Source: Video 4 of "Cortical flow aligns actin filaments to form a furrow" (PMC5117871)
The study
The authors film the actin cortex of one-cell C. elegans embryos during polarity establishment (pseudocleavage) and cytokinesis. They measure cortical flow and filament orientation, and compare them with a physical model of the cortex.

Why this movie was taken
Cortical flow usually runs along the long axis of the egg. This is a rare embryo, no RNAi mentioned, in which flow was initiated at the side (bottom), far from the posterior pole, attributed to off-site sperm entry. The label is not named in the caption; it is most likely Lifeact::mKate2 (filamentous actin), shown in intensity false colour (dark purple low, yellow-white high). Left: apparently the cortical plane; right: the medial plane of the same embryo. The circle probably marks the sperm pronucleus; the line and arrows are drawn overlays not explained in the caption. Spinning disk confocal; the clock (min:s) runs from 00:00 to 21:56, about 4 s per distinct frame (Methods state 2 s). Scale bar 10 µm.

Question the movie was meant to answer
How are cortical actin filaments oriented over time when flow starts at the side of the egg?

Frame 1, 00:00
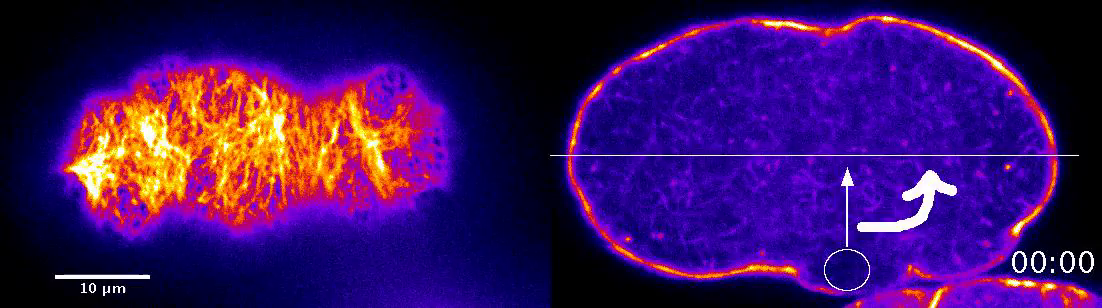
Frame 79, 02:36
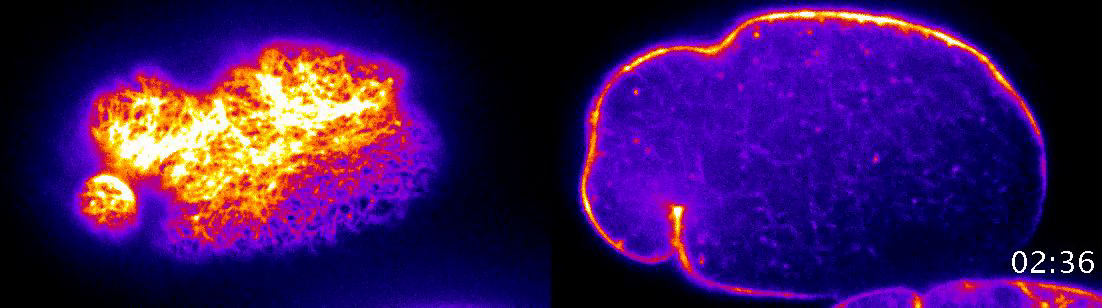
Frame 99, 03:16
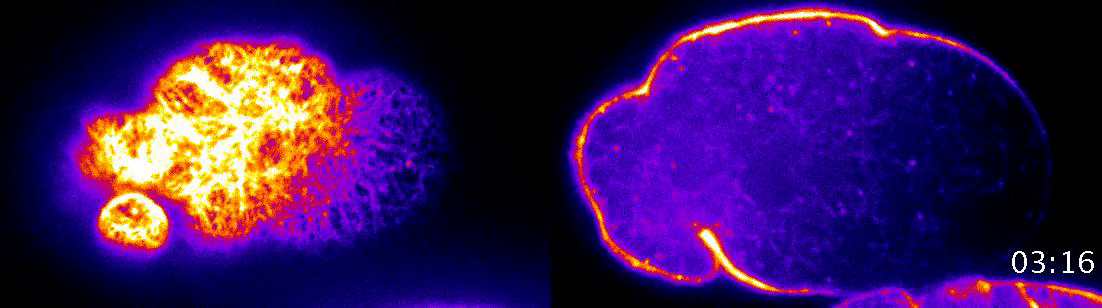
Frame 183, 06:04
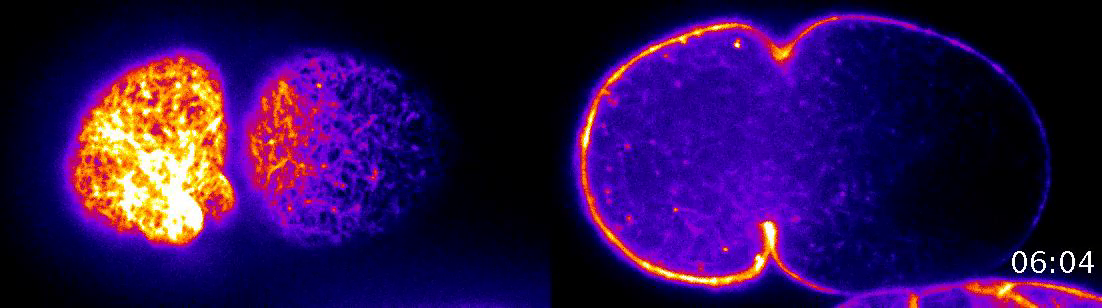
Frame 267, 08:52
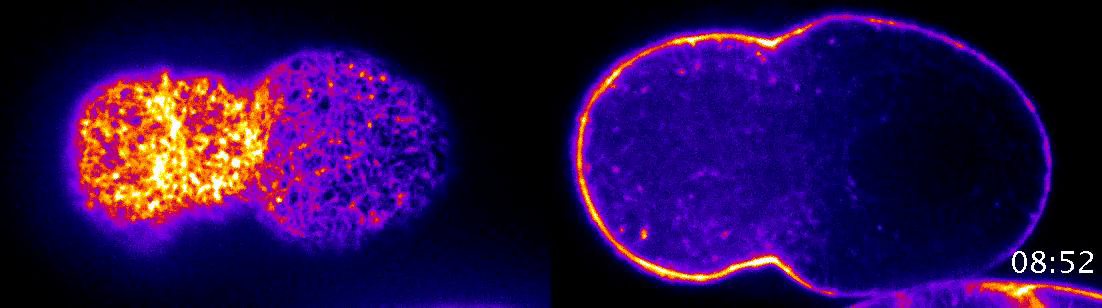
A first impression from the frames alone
Lengthwise actin bundles replace crosswise ones just before the cortex turns toward the nearest pole. Seen: crosswise bundles give way at about 01:15 to bundles running along the egg's long axis by about 02:08-02:32. The flow then swings onto the long axis and this order is erased by about 03:00. Established: polar-triggered zygotes normally compress filaments crosswise, and simulations propose that aligned bundles help rotate a misplaced posterior domain. Inference: lateral flow may build the tension pattern that then corrects its own axis. The alignment seems to lag the flow by about a minute, so it could record past strain. Sequence does not prove cause, and this is one embryo.

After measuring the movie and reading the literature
Lengthwise actin order precedes turning of polarity axis
In the one filmed worm egg whose polarity started on the wrong side, surface actin bundles switched from crosswise to lengthwise and were most ordered about when the whole surface began to turn the polarity axis onto the egg's long axis, but whether the bundles caused the turn was not tested.

First, the limit: the test that would show bundles turn the axis, cutting or disordering them, cannot be run, and this is 1 of 1 lateral-start embryo. What follows is timing.

The worm zygote normally clears actomyosin at one pole, and cortex flows along the long axis. Here clearing began at the side. The reader saw crosswise bundles replaced by lengthwise ones, then a turn onto the long axis.

The switch is real. Orientation goes from crosswise (-0.33) through zero at 76 s to lengthwise (+0.20 at 140 s) and back through zero at 188 s. It survives changes of filter, channel and mask and occurs in 6 of 6 surface blocks. In 0 of 2 polar-start embryos does lengthwise order develop with flow, though one begins weakly lengthwise.

'Before the turn' needs care. Median cortical flow leans towards the long axis at 84-108 s, when order is near zero; that speaks against order coming first. In the medial plane, however, the early phase is mostly widening: the cleared domain's centre stays about 60-80 degrees from the pole until 120-130 s. Then the cortex rotates together (onset 120-136 s, peak 156 s) and the centre is within about 10 degrees of the pole by 220-240 s. All 6 blocks are lengthwise before this rotation, but 4 of 6 peak at or after its onset. A polar embryo shows no such rotation. In the posterior half the mean direction then swings from -5 to about 70 degrees between 144 and 192 s while strength falls to 0.04: partly turned, partly lost.

Order matches compression 76-84 s earlier, better than 500 of 500 surrogates. This is far longer than the paper's 0.06 min for pseudocleavage, and neither strain-memory fit was predictive. The lag is suggestive, in one embryo.

The best account of the alignment is the authors' own: compression sets filament direction. They show this embryo and state the horizontal-to-vertical transition. That such bundles then pull the domain to the nearest pole is already argued from simulations in PMC13630317, which also cites a furrow-based account by Bhatnagar et al. that I could not open. What remains is a timing sequence in one living embryo, compatible with that idea. It cannot separate bundle tension from the deep fold, from the domain edge reaching the pole, or from a hidden cytoplasmic force; visible cytoplasmic clearing moves with or after the cortex. A modest addition.

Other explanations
1. Passive record only; something else turns the axis (0.45). For: median flow leans at 84-108 s when order is about zero; 4 of 6 blocks peak at or after rotation onset; order fades while rotation is still fast. Against: the domain centre does not move poleward until about 120-130 s, after all 6 blocks are lengthwise.
2. Tension in the deep anterior fold rather than bundles (0.3, may act together). For: fold deep by about 01:48, its edge reverses at the turn. Not separable here.
3. Geometry: the domain's posterior edge reaches the pole at roughly 100-160 s by threshold, when rotation starts. Not excluded.
4. Cytoplasmic flow or pronucleus pulls the domain. Dark cytoplasm stays at the bottom until 132-144 s and moves at 144-180 s, with or after the cortex; a hidden earlier force is not excluded.
5. Artefact of focus, LUT, saturation or edges: rejected for the orientation switch; rotation is seen in both planes. The neighbour pressing at bottom right remains a possible mechanical bias.

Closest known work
PMC13630317 (opened) is nearest for the interpretation: simulations in which lateral symmetry breaking aligns bundles and their anisotropic tension rotates the posterior domain to the nearest pole; axis error 14 vs 26 deg without order. Its one living example carries PAR-2, SAS-7 and NMY-2 labels, no actin. Same: the proposed mechanism. Left as new: actin order and turn timed together in one living embryo.
PMC5117871 (source, opened): same embryo, alignment reported, no claim about the bundles turning the axis.
Bhatnagar et al. 2023 Current Biology (not opened; known only through PMC13630317): active nematic model with the pseudocleavage furrow driving axis convergence, plus experiments; may contain similar timing data.
PMC6985163 and PMC6417861 (search abstracts only): axis selection by PAR geometry or centrosomes.

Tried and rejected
Display, filter-width, saturation and mask artefacts. Surface-averaged strain-memory model: trained on the first 140 s it fails afterwards, R2 -16 and -45, so it is not offered as proof. Local co-moving regression: low R2, no positive early coupling. Polar embryos as false-positive check for order and Video 1 for rotation. Posterior medial sector tracking after 150 s was unreliable (correlation 0.27-0.55) and left out of the rotation estimate. Not runnable: bundle cutting, more lateral-start embryos, myosin or tension in this embryo.

